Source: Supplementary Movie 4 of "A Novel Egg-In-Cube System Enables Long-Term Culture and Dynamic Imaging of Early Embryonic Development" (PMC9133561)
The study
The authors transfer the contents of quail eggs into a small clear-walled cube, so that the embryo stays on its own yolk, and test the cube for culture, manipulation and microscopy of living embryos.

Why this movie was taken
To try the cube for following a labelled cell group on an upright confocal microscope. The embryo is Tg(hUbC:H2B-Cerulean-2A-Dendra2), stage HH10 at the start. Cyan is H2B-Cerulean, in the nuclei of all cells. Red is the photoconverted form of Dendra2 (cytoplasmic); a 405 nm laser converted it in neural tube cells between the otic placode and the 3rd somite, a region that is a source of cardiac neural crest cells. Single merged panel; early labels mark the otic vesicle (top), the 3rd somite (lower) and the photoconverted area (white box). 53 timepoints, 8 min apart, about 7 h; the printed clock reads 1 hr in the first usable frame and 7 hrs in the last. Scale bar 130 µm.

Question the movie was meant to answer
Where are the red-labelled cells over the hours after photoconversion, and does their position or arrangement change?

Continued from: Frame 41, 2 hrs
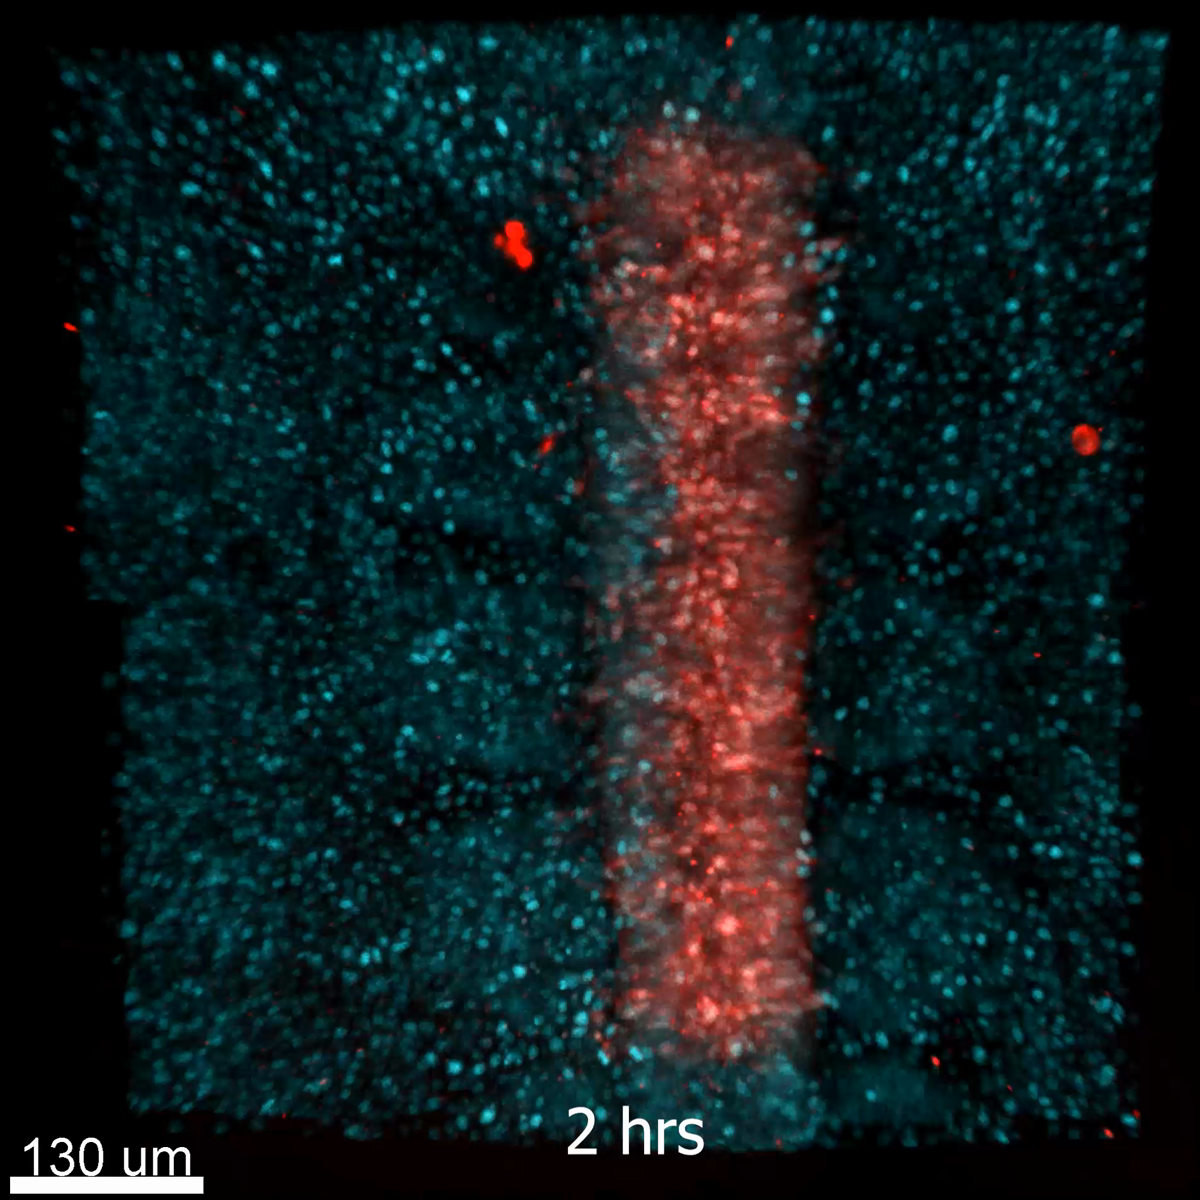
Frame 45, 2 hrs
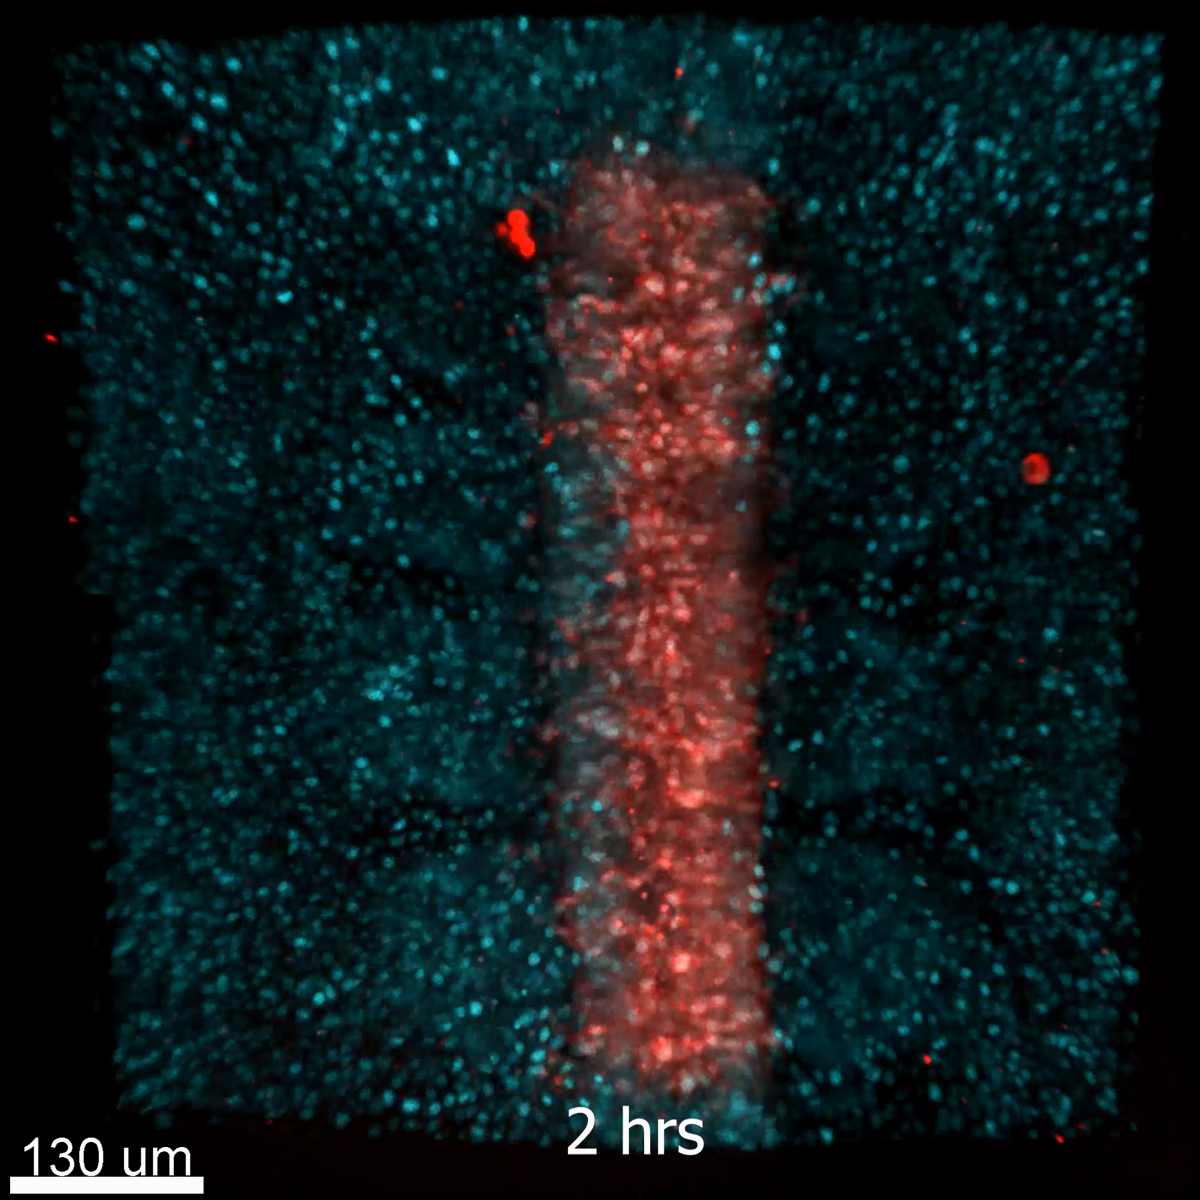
The labelled hindbrain cells are still one neuroepithelial segment, with no organised crest stream leaving it. Between these two timepoints the embryo drifted, carrying the tube about 32 µm sideways and 20 to 25 µm caudally. The pale nuclei near the third somite, the clefts between the flanking nuclear blocks and the large round body beside the tube made the same move, so neither the labelled cells nor the flanks were rearranging.

Faint Dendra2-positive spots and streaks along both margins travelled with the tube and remain mostly within 20 to 30 µm of it. Those on the smoother side are a little more distinct, which fits cells starting to delaminate, but they have not clearly advanced, and a change in focus would look similar.

The speck now at the ragged margin is not an escaping cell: like the clumped debris, it barely moved while the tube slid toward it. The segment's length and width are essentially unchanged.

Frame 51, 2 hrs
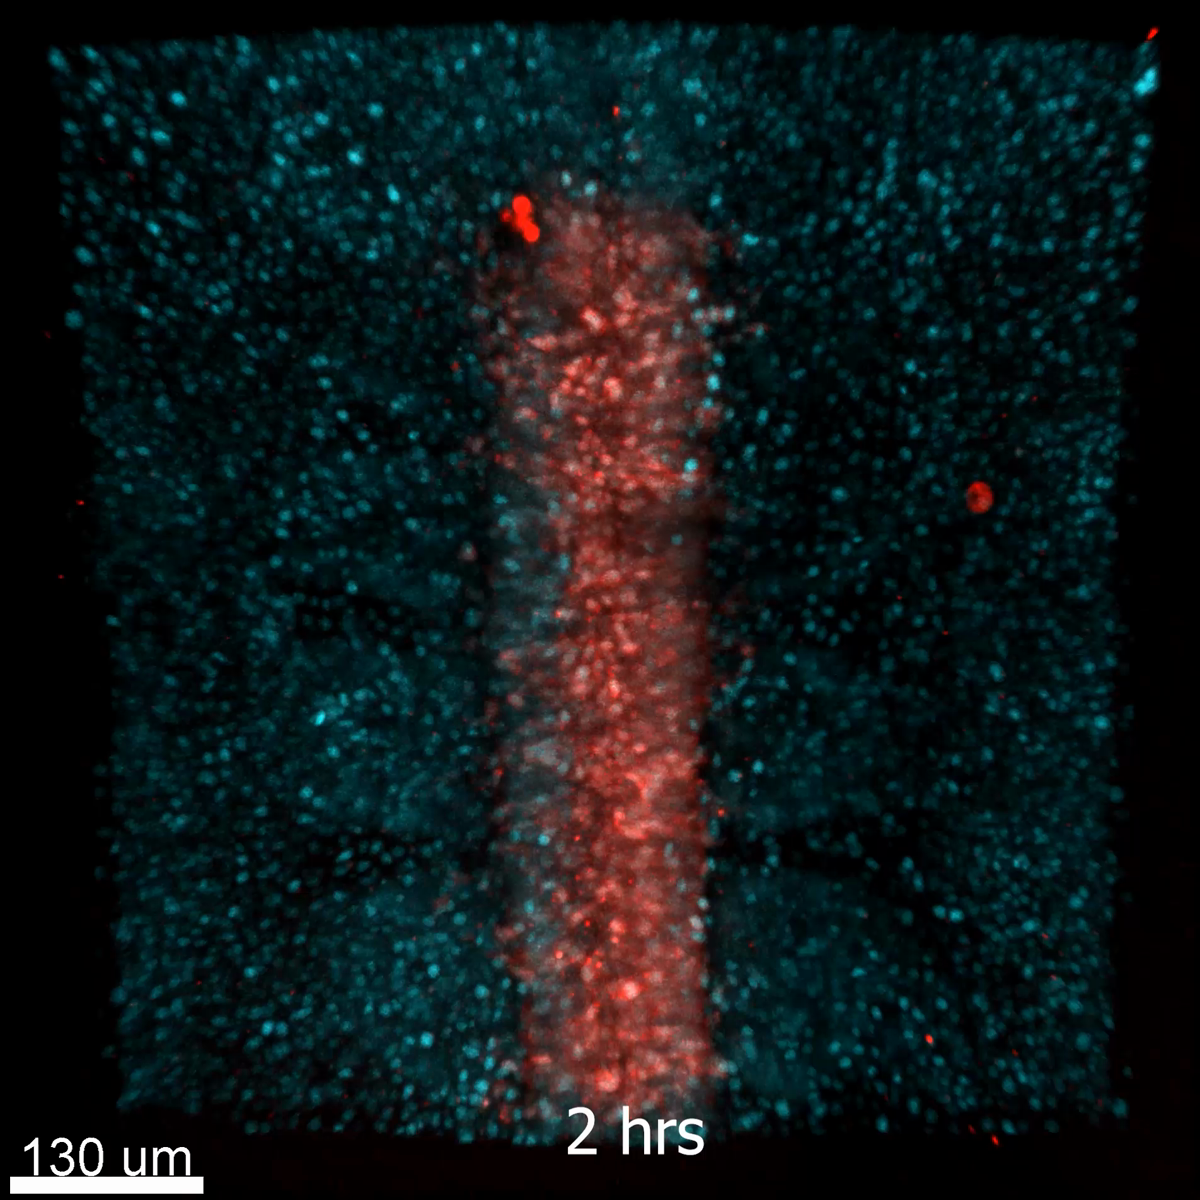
The labelled hindbrain cells remain one neuroepithelial segment, with no organised crest stream leaving it. The embryo kept drifting over two timepoints, carrying the tube about 40 µm sideways and 20 to 25 µm caudally. The large round body and a bright nuclear cluster in the flanking somite-like block moved almost equally, while the clumped debris shifted only about 10 µm the other way.

Isolated Dendra2-positive spots along both margins rode with the tube, so they probably belong to embryonic tissue. Most still lie within about 30 µm of it. They stand out a little better at the rostral end, which fits early delamination, but their distances have not clearly grown, so changing focus or tilt remains possible.

In the flanking block, one nucleus in the cluster became compact and bright and stayed so. Its H2B-Cerulean probably reports condensed chromatin, either mitotic or dying, although refocusing could contribute. The evenly spaced nuclei visible across the dark clefts are probably surface ectoderm spanning the gaps between somites.

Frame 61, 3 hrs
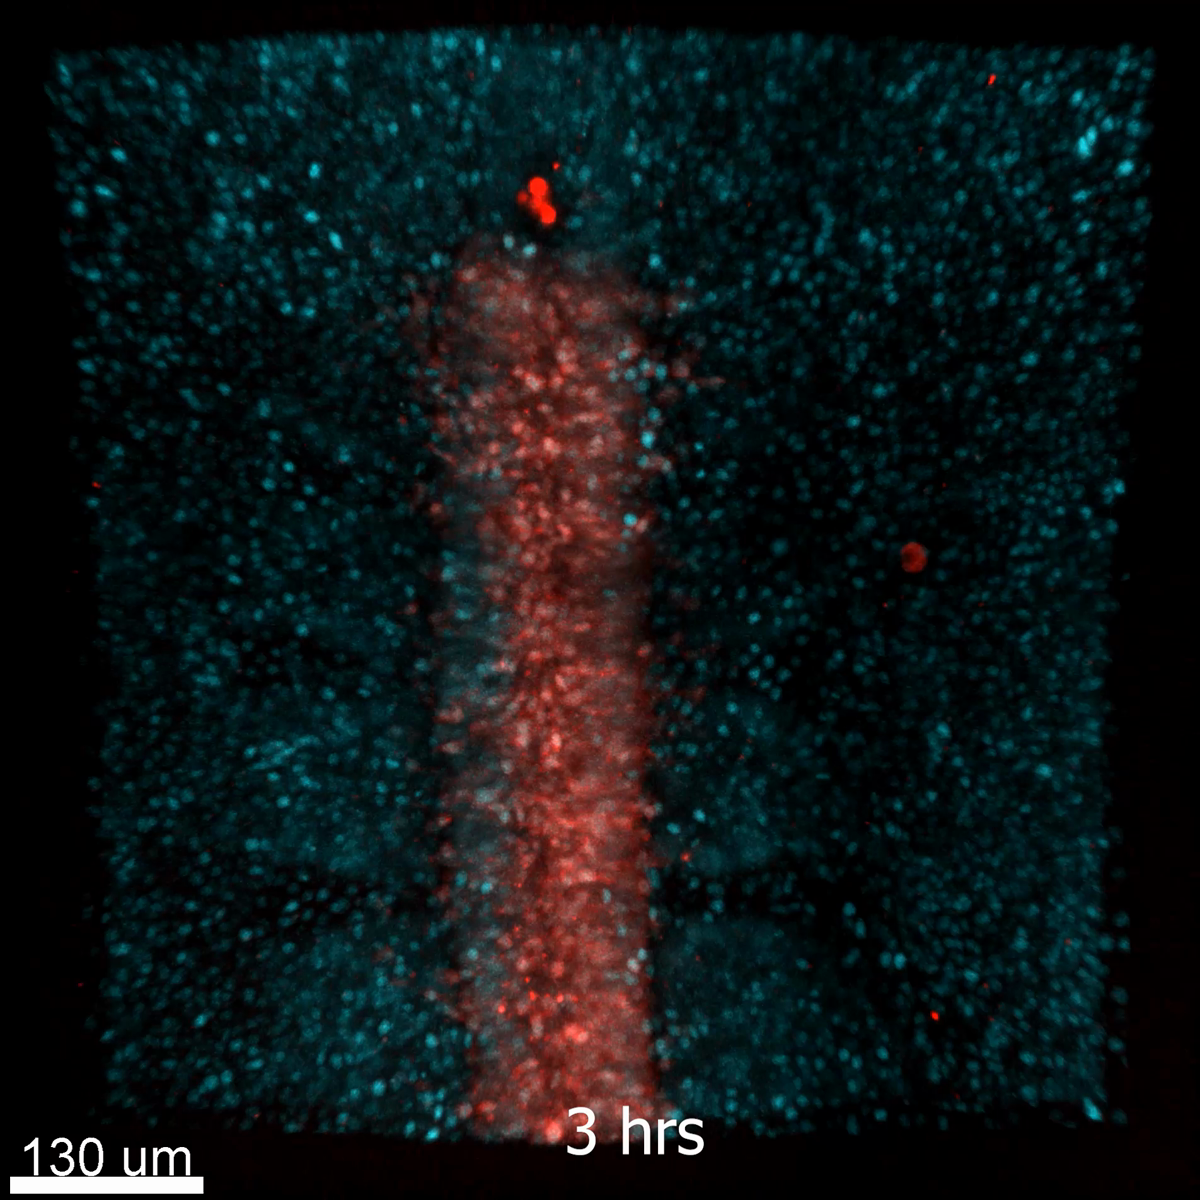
The labelled hindbrain is still one neuroepithelial segment, but crest cells may now be starting to spread from its rostral part. Dendra2-positive streaks there, on the side facing the large round body, reach about 45 µm from the tube margin, compared with roughly 35 µm before, and others fringe the opposite side. The gain is only about a cell diameter and no stream has formed, so tilt or focus could still account for it.

The embryo drifted in steps, carrying the tube about 40 µm sideways and the round body with it, while the clumped debris slipped the other way. The tube's rostral end moved caudally about 43 µm and the third-somite region only about 25. This apparent 3% shortening is probably a changed viewing angle rather than tissue contraction.

The compact bright nucleus in the flanking block lost its condensed look early in the interval, which favours mitosis over death, although I could not identify daughters with confidence.

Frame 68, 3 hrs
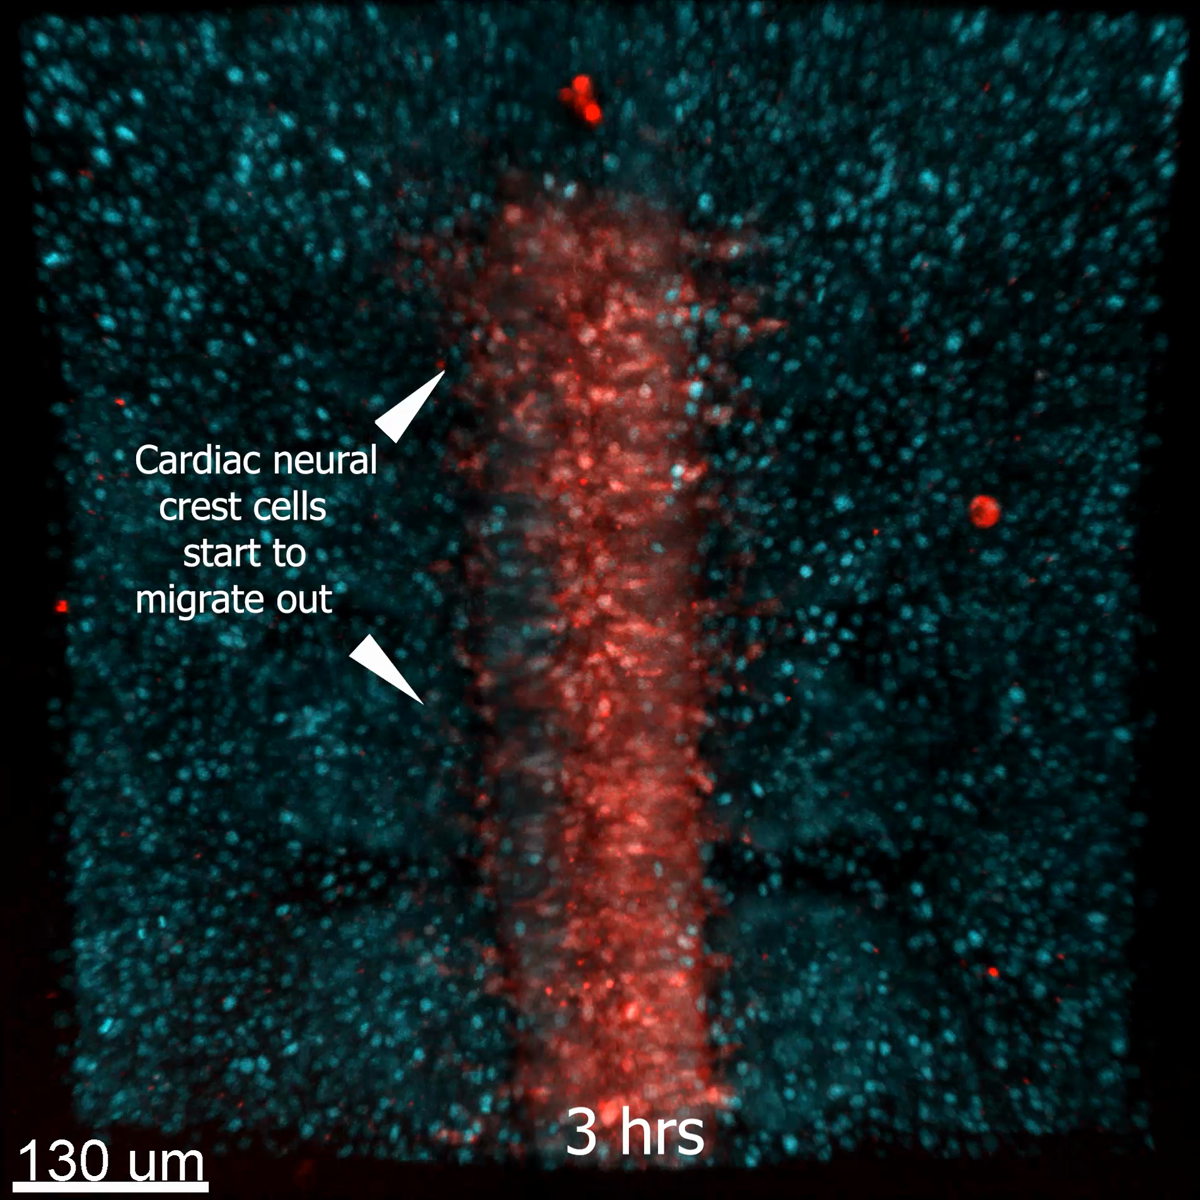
Cardiac crest cells are probably now leaving the labelled hindbrain, and the authors mark this as the onset of migration. Transversely drawn-out Dendra2-positive cells flank both sides of the rostral tube, the farthest about 60 µm from its margin, against 45 to 55 µm before. Leading on both sides suits lateral migration better than tilt, which should expose one wall.

Most of that gain came in one abrupt step, when the view re-centred, sharpened and enlarged by about 5%, so many cells were probably already out but poorly resolved. They then barely advanced, riding with the tube as it drifted about 28 µm sideways.

Along one side, labelled cells line the outer edge of a weakly converted strip of neural tube. They may have crossed it from the dorsal midline, although the strip may simply be side wall less exposed to the converting laser.

Emigration is not confined to the rostral end. On the round-body side the caudal fringe stays short, but on the opposite side faint labelled cells already lie about 50 to 60 µm out over the somite behind the dark cleft. This one-sided difference gives no clear rostral-to-caudal order of exit. Most labelled cells remain in the neuroepithelium.

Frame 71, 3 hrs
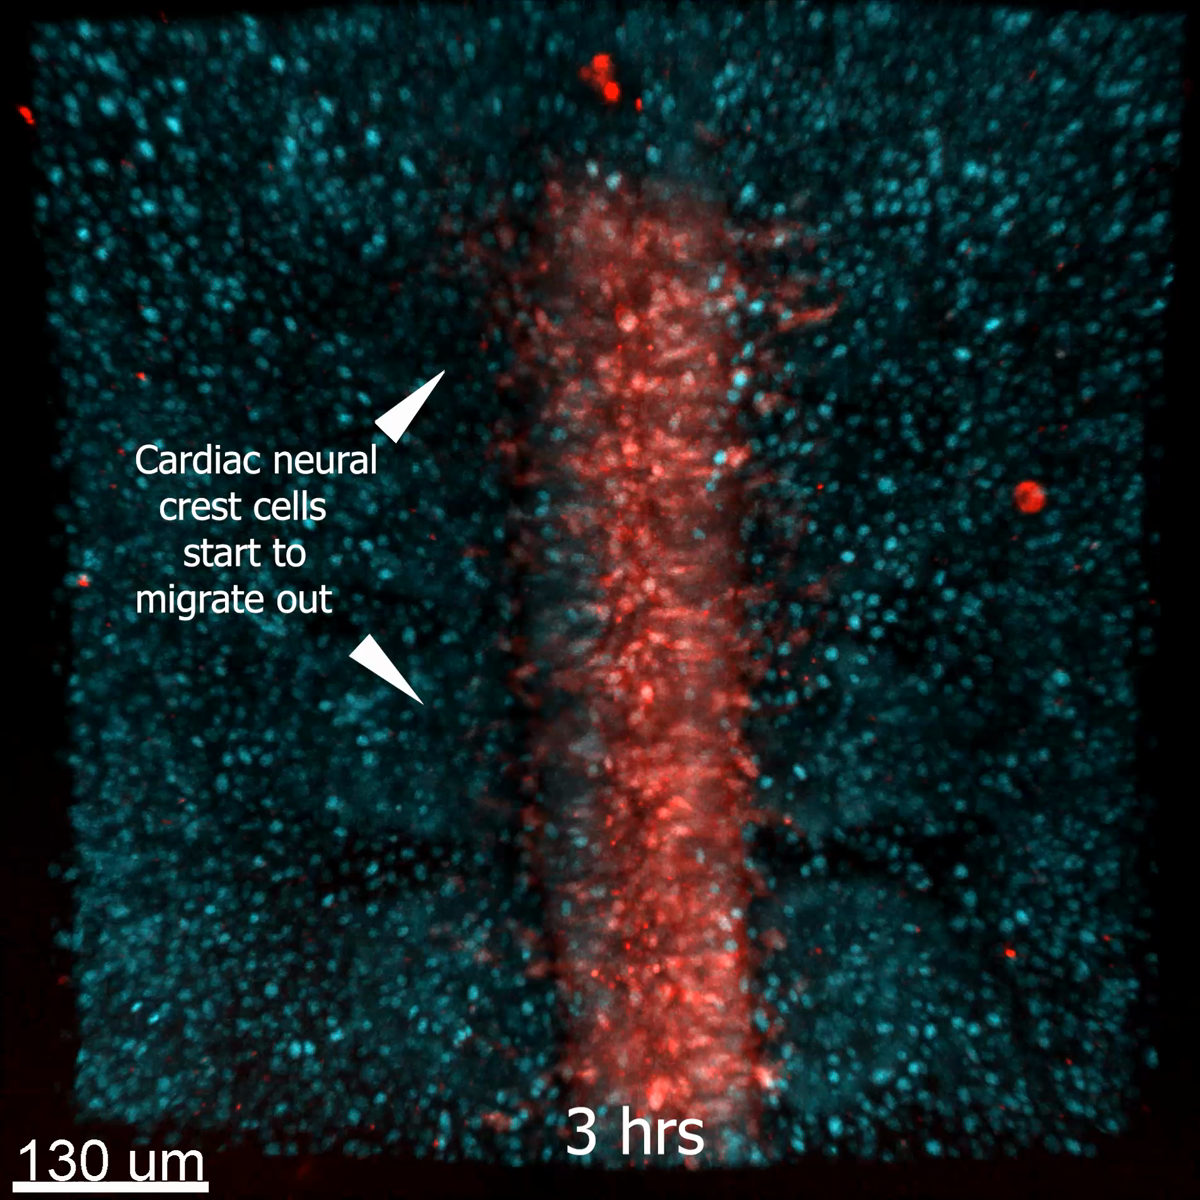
Cardiac crest cells on the side facing the large round body are probably moving farther into the flank. The leading Dendra2-positive cell at the rostral end now reaches about 70 µm from the tube margin, against 60 µm before, and has a drawn-out, laterally pointing shape. A second streak about midway along the tube gained perhaps 5 to 10 µm.

The embryo drifted about 30 µm sideways and 10 µm rostrally between these two timepoints. Tube, pale marginal nuclei and round body made that move together; the leading cells went slightly farther, so drift alone does not explain their gain. About 1 µm/min is plausible for a crawling cell, but a single interval is short, and a changed tilt could add a few micrometres.

On the opposite side the fringe barely advanced, and cells beside the caudal somite cleft kept their distance from the tube. Most labelled cells remain in the neuroepithelium.

